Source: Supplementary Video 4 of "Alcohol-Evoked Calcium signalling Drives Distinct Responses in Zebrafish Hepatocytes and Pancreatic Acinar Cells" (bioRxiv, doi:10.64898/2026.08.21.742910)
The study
The authors expose zebrafish larvae to ethanol and use calcium reporters, calcium buffering and drugs to study the role of calcium in liver and exocrine pancreas cells.

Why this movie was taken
To examine TRPML1, a lysosomal calcium channel, in hepatocytes. A living, immobilised 6 days post-fertilisation Tg(fabp10a:GCaMP6s) larva was treated with 5 µM ML-SA1, a TRPML1 agonist, which stays in the medium during imaging. No ethanol is mentioned for this movie. Supplementary Video 3 is the vehicle control. Hepatocytes express the calcium indicator GCaMP6s (green, brighter when calcium is higher). One panel; by the methods, each frame is a maximum-intensity projection of a confocal z-stack, taken every 45 s. The printed clock (min:s) runs from 00:00 to 09:45 over 14 frames. Scale bar probably 20 µm, as in the related figure; not stated for the movie. The time since drug addition is not given.

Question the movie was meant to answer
How does GCaMP6s fluorescence in individual hepatocytes behave over time in the presence of ML-SA1?

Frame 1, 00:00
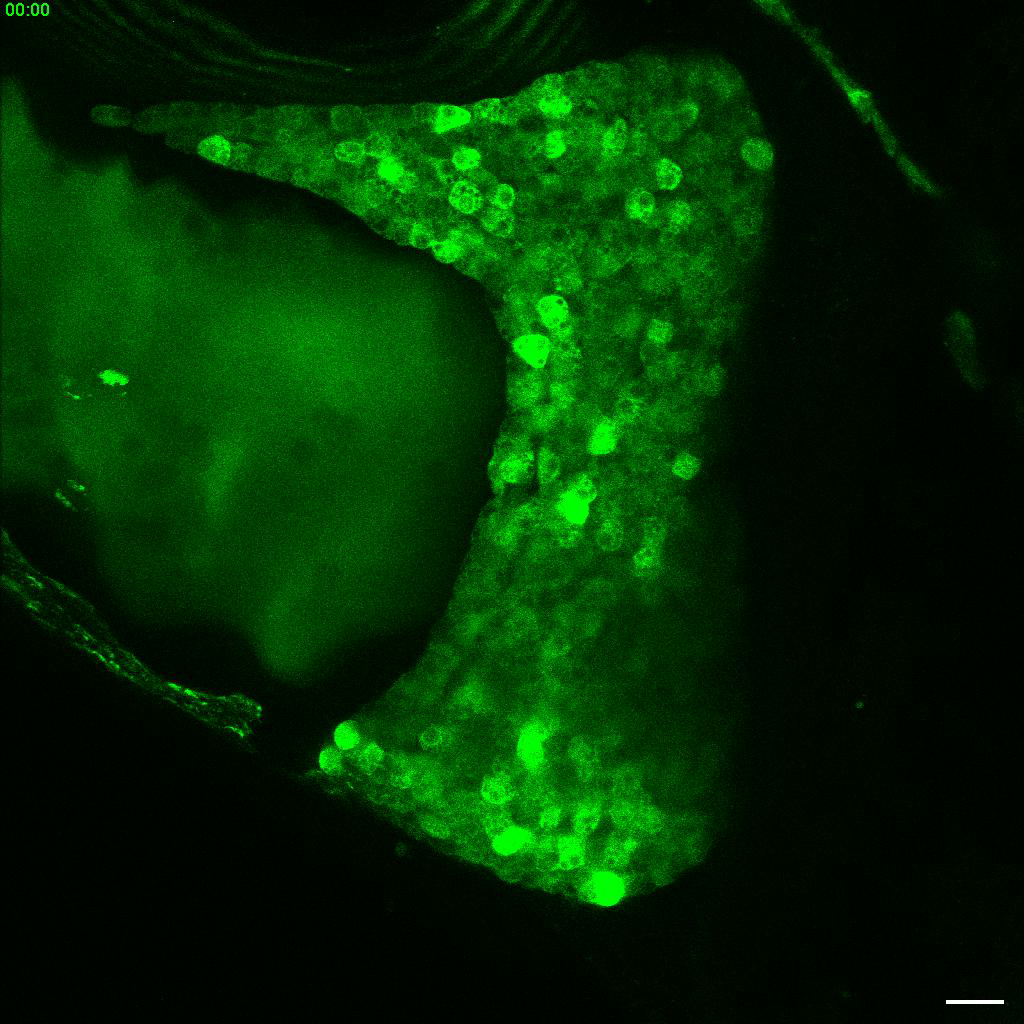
The hepatocytes of this larval liver differ widely in GCaMP6s signal: a scattered minority are very bright, while most neighbours are dim. The fabp10a promoter restricts the reporter to hepatocytes, so the signal outlines the liver as it curves around a weakly glowing mass, probably autofluorescent residual yolk.

Hepatocytes normally keep cytosolic calcium near 100 nM by pumping it into the ER and out of the cell. Hormones and nucleotides raise it in pulses through IP3 receptors, tuning metabolism and bile secretion, and gap junctions can pass the signal between neighbours. Lysosomes are a smaller store that empties through TRPML1, and in other cells this release can trigger further ER release or calcium entry. ML-SA1 opens TRPML1 and is already present, so this frame is not an untreated baseline.

The brightest cells sit singly or in small groups rather than in one continuous domain, which fits cell-by-cell calcium elevation. Unequal reporter expression, overlapping cells in the projection or a stressed cell could look the same. Several cells have a bright rim or cytoplasm around dark round areas that exclude the indicator, perhaps nuclei, lipid droplets or vacuoles. Only change over time can separate calcium transients from fixed brightness, and only the vehicle control can link them to TRPML1.

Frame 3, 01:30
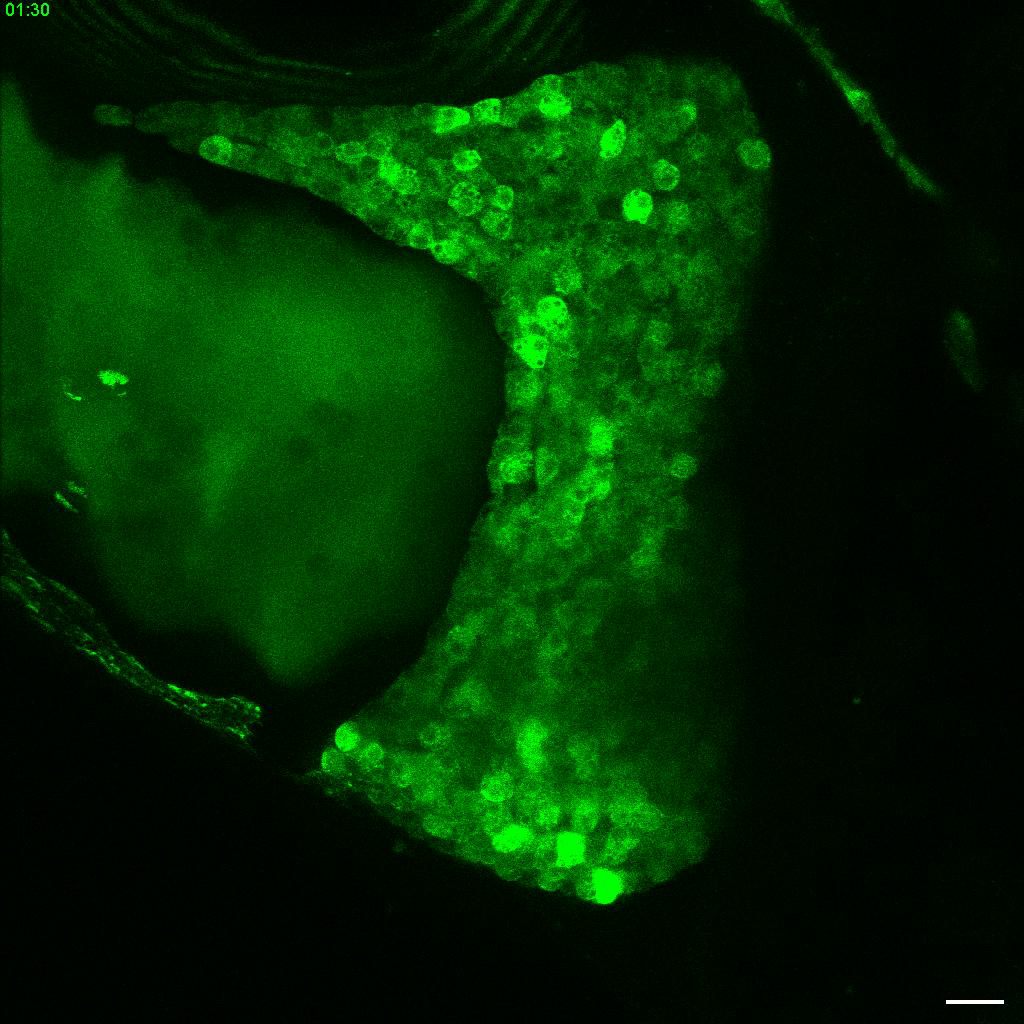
Individual hepatocytes are raising and lowering cytosolic calcium independently, so part of the brightness mosaic in the first frame was live signalling. Two cells in the broad upper part of the liver brighten by 00:45 and stay high at 01:30, while one near the lower margin climbs through both intervals. In the middle of the liver, a very bright cell falls sharply by 00:45 and has lost its saturated signal by 01:30, while a cell about one cell away nearly doubles its signal by 00:45. A relay or coincidence could explain that order. At the yolk-facing waist, one cell dims mainly after 00:45, exposing round indicator-free areas, just as a spot beside it flares at 01:30. Other bright cells barely change.

Reporter synthesis and turnover are too slow for these swings, and bleaching cannot explain the rises, though slight tissue movement may affect some cells. The falls probably reflect pumping into the ER and out of the cell. No wave crosses the liver, which argues against strong coordination at this sampling rate, but with 45 s between frames, a sustained rise could hide faster oscillations. The calcium source, lysosomal or ER, remains unresolved.

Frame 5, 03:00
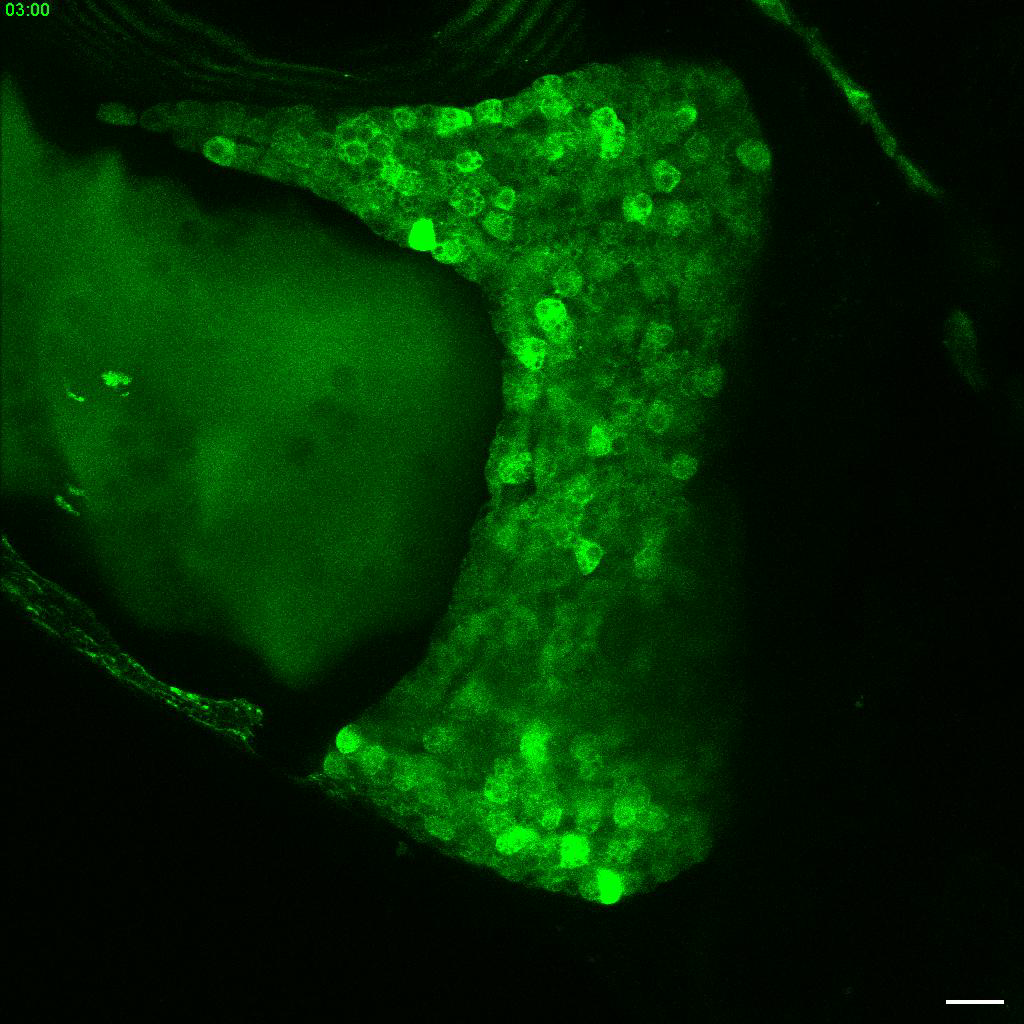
Single hepatocytes keep starting and ending calcium elevations on their own schedules. The strongest rise occurs at the yolk-facing margin, where a dim cell reaches near-saturating GCaMP6s signal by 02:15 and holds it at 03:00. The cell touching it shows no matching jump, so if gap junctions couple them, they did not visibly pass this rise on. A cell in the lower half of the liver brightens only by 03:00.

Elsewhere hepatocytes recover: the waist spot that flared at 01:30 is back to its earlier level by 02:15, so it rose and fell within 90 s. One bright cell in the broad upper part falls between 02:15 and 03:00, revealing a dark round area, probably its nucleus. Near it, another dims by 02:15, then that spot brightens again with an adjoining cell, perhaps a repeat pulse or local coupling. In the tapering arm, a rosette around dark rounds lights up at 02:15 and changes pattern by 03:00; whether it is one vacuolated cell or several is unclear.

The brightest lower-margin cells stay high, suggesting sustained elevation, stress or heavy reporter expression rather than brief pulses.

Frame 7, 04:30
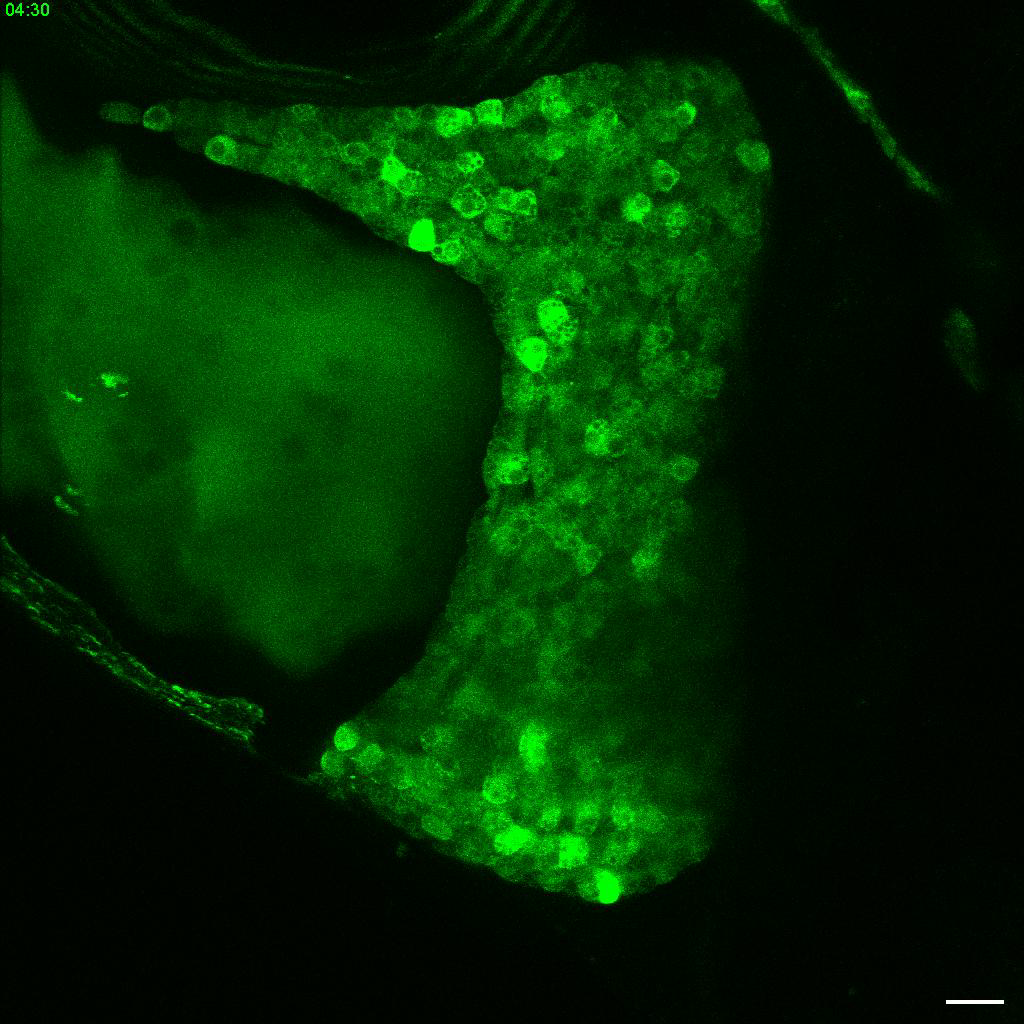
Hepatocyte calcium elevations now show a clear range of durations. Another brief pulse occurs in the middle of the liver, where a cell flares at 03:45 and is nearly back to its surroundings by 04:30, so it too rose and recovered within 90 s. The cell touching it, bright at 03:00, was already fading as this one rose. That order could reflect a delayed signal passed between neighbours or coincidence. By contrast, the yolk-facing cell that jumped at 02:15 is still near saturation, so its calcium entry or release probably keeps pace with removal.

The bright pair in the broad upper part recovers by 03:45, as does much of the rosette in the tapering arm, leaving a faint ring. Other hepatocytes take over: one below the rosette and one at the yolk-facing waist climb through both intervals, while cells near the arm's tip and beside a vacuolated cell brighten only by 04:30. Activity is turning over, with no liver-wide rise or decline, though this cannot show whether TRPML1 drives it.

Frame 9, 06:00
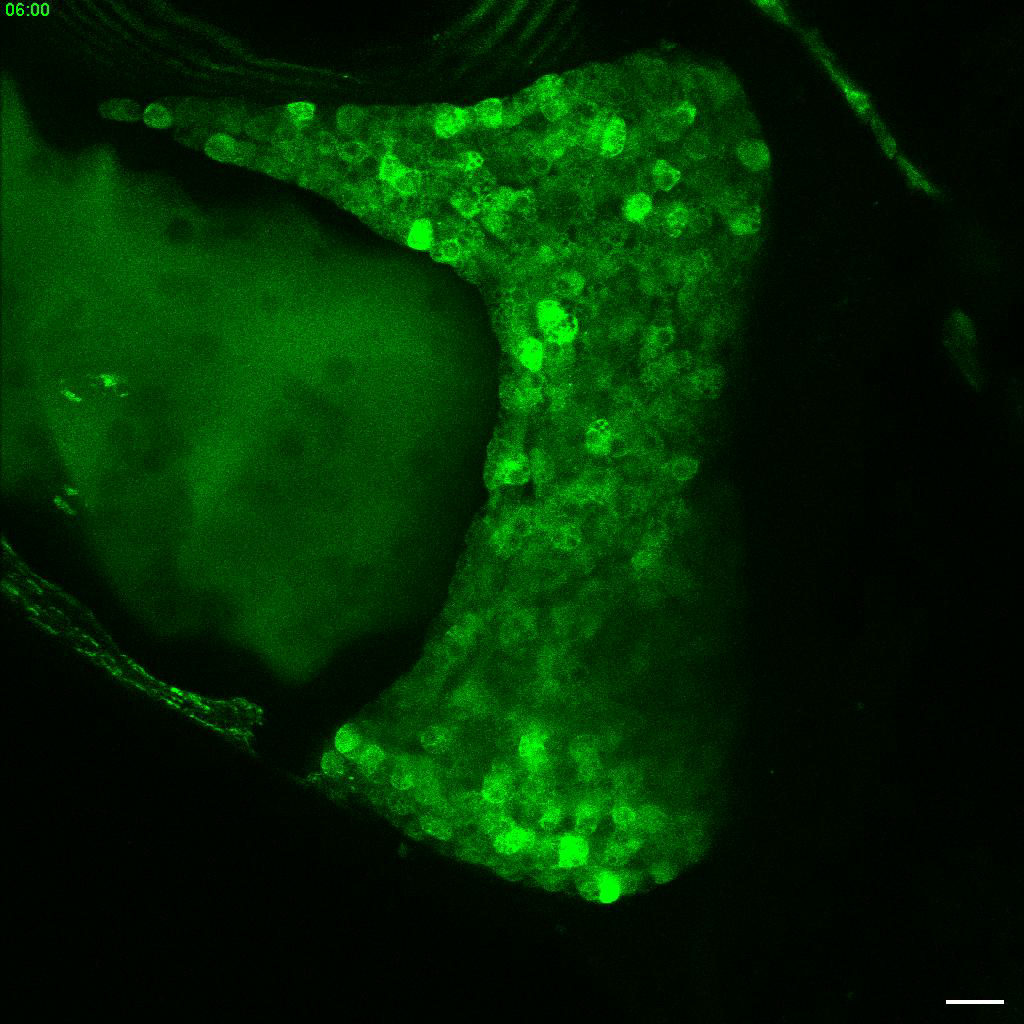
Hepatocytes keep turning calcium signals on and off, and some now repeat. In the middle of the liver, the same cell that flared at 03:45 brightens again at 05:15 and has faded by 06:00, so its two pulses are 90 s apart. The cell touching it, already weak, falls back to background as the second pulse rises. The box-shaped cell in the broad upper part loses its signal by 05:15 and partly regains it by 06:00, while its rounded neighbour stays lit. Because the two repeating cells peak at different times, a shift of the whole imaging depth is an unlikely cause. Repeated release and pumping within each cell fits better, although sampling every 45 s could hide a faster rhythm.

New rises by 06:00 include a cell along the arm and two in the broad upper part. The vacuolated cell at the yolk-facing waist also brightens, up to 90 s after the cell touching it. Gap-junction relays usually take seconds, so a separate onset seems likelier. Its round indicator-free spaces persist through the rise.

The long-lasting yolk-facing cell remains very bright, but its saturated area starts to shrink by 06:00 as the cell touching it dims; a local focus shift may contribute. Near the arm's tip, cell rims give way to more even signal, but slight tissue movement could explain that without a calcium change.

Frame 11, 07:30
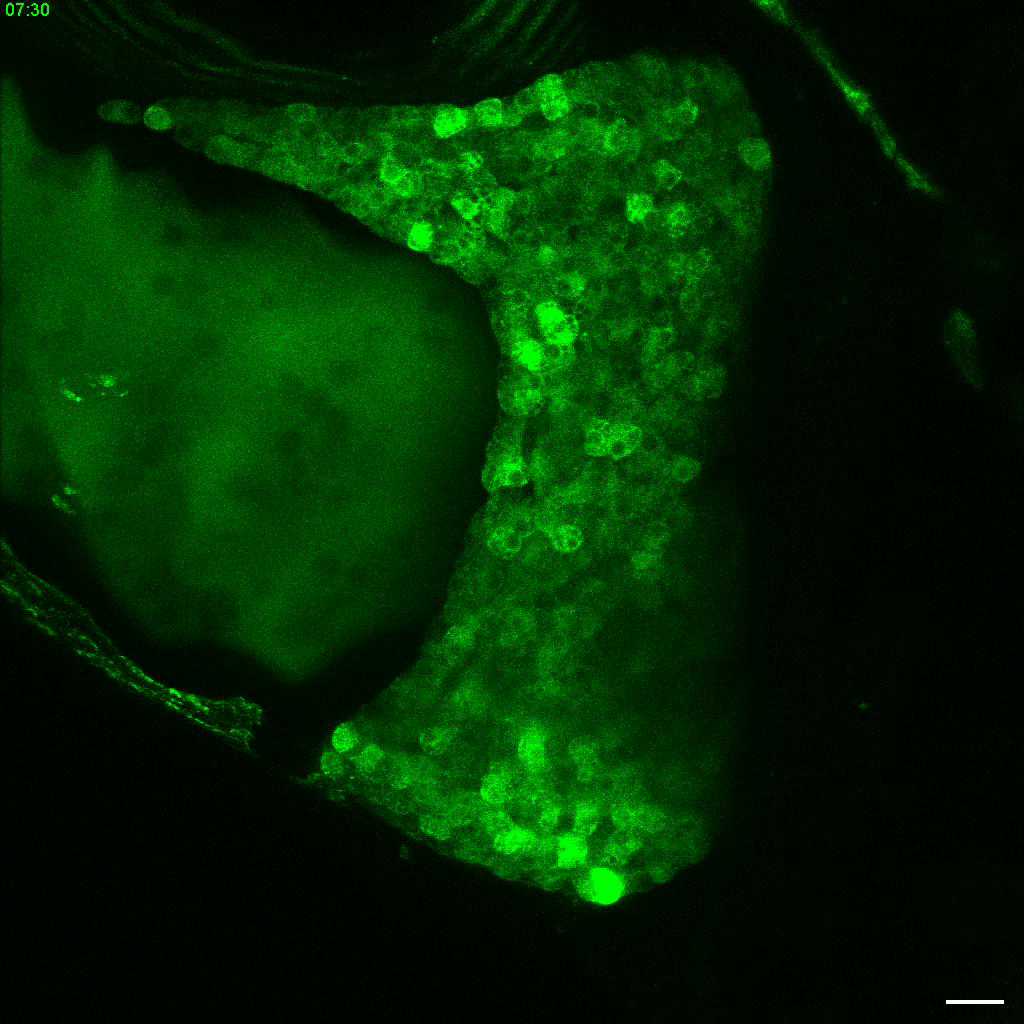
Hepatocytes continue to signal asynchronously, with brief pulses, repeats and slow rises. The cell in the middle of the liver that pulsed at 03:45 and 05:15 peaks a third time at 06:45, again 90 s later, and by 07:30 has recovered only partly. One cell near the yolk-facing margin in the lower half flares at 06:45 and is almost back to background by 07:30, as does another on the outer edge of the arm. A bright cell on that edge at 06:00 has already faded by 06:45, so clearance within 45 s recurs across the liver.

Beside the vacuolated cell in the middle of the liver, a neighbour climbs through both intervals, while the first cell dims slowly but persists. At the lower margin, the near-saturated area widens by 06:45 and stays wide, much as it was at 00:00. A second hepatocyte beside or behind the brightest one may have joined it, or that cell's own signal may have risen again. Calcium or IP3 passing through gap junctions, shared stimulation or chance could explain such groups.

In the broad upper part, several cells recover, one revealing indicator-free spaces as it dims. The long-lasting yolk-facing cell stays bright but loses much of its saturated area by 06:45, and darker spots appear inside it, so calcium removal may be gaining on release, unless focus shifted. Neither a liver-wide surge nor exhaustion appears with ML-SA1 present.

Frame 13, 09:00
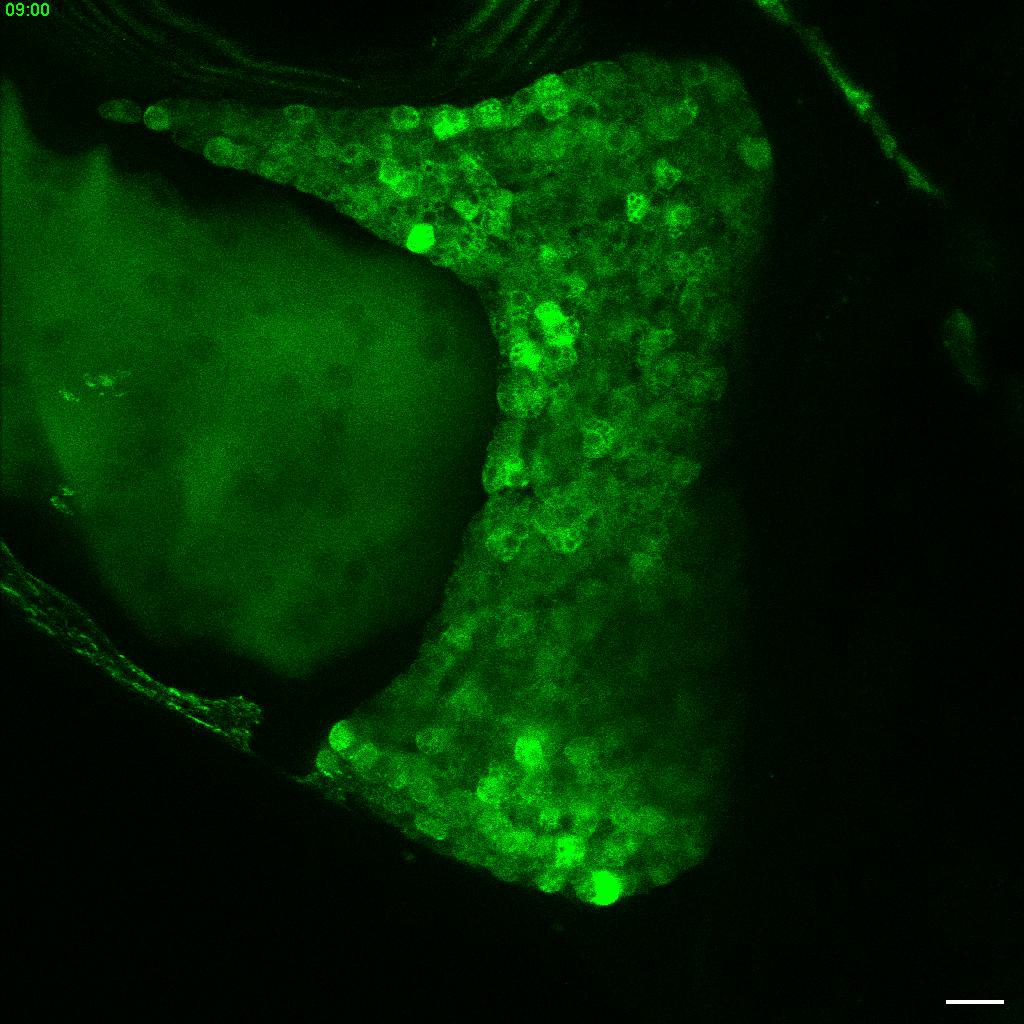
Neighbouring hepatocytes recover at different rates. In the middle of the liver, the neighbour that had climbed beside the vacuolated cell fades to a rim by 08:15 and merges with background by 09:00, while the vacuolated cell, which had already been dimming slowly, stays visible. Each cell probably sets its own balance of calcium release, entry and pumping. In the lower lobe, an oval cell that had been bright since 00:00 loses most of its signal by 08:15, so an elevation lasting over seven minutes can still end. The near-saturated area at the lower margin narrows gradually by 09:00. The dim cell beside it was visible even while the area was wide, so the narrowing does not settle whether one cell or two were involved.

The waist cell nearest the yolk dims from 08:15, as does one in the broad upper part by 09:00, and both show round indicator-free spaces more clearly, probably because high signal had masked them.

New elevations continue. On the arm's outer edge, the cell that flared at 06:45 becomes visible again by 08:15, more weakly, and persists. A cell in the lower lobe brightens by 09:00. A smaller rise near the arm's tip coincides with tissue movement there, so it may not be a calcium change. The long-lasting yolk-facing cell regains much of its saturated signal by 09:00, which suggests a partial dip and renewed elevation rather than a steady failure to clear calcium.

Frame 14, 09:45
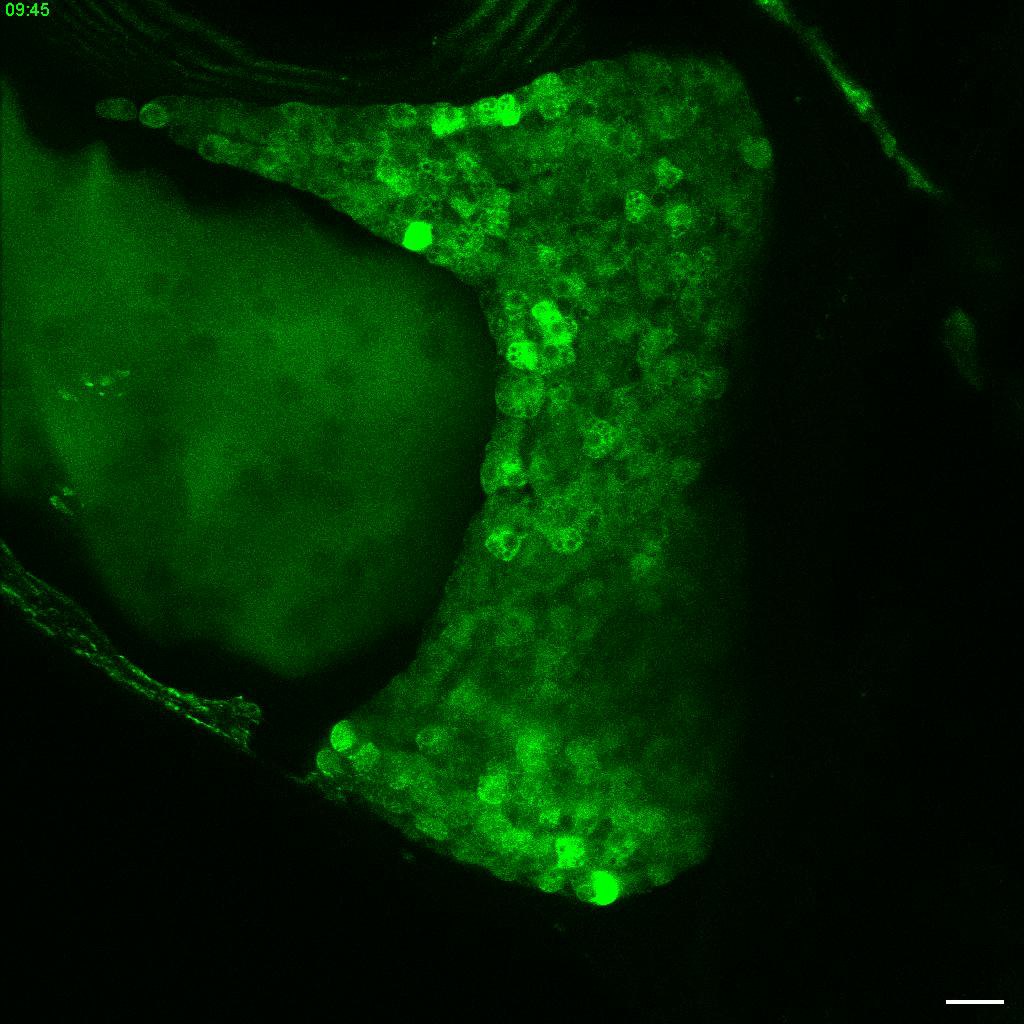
Hepatocytes are still starting and ending calcium elevations independently as the recording closes. On the arm's outer edge, one cell rises sharply by 09:45 beside an already bright neighbour, with no matching jump there. Of the lower-lobe cells that were brighter at 09:00, one has dimmed clearly and another only partly. A vacuolated cell in the broad upper part also fades.

At the yolk-facing waist, round indicator-free spaces look sharper in cells that remain bright, perhaps from a small focus shift rather than a calcium change.

The long-lasting yolk-facing cell is back to the near-saturated signal it had at 02:15, after a partial dip around 06:45. It has been elevated for over seven minutes and still retains its indicator, which argues against membrane rupture but not against stress.

With ML-SA1 present, the movie therefore shows persistent, asynchronous signalling with brief, repeated and sustained elevations. In the vehicle larva of Supplementary Video 3, hepatocytes keep nearly constant relative brightness over the same time, so the contrast fits an effect of the agonist. One larva of each kind cannot prove it, and lysosomal release was not measured directly.

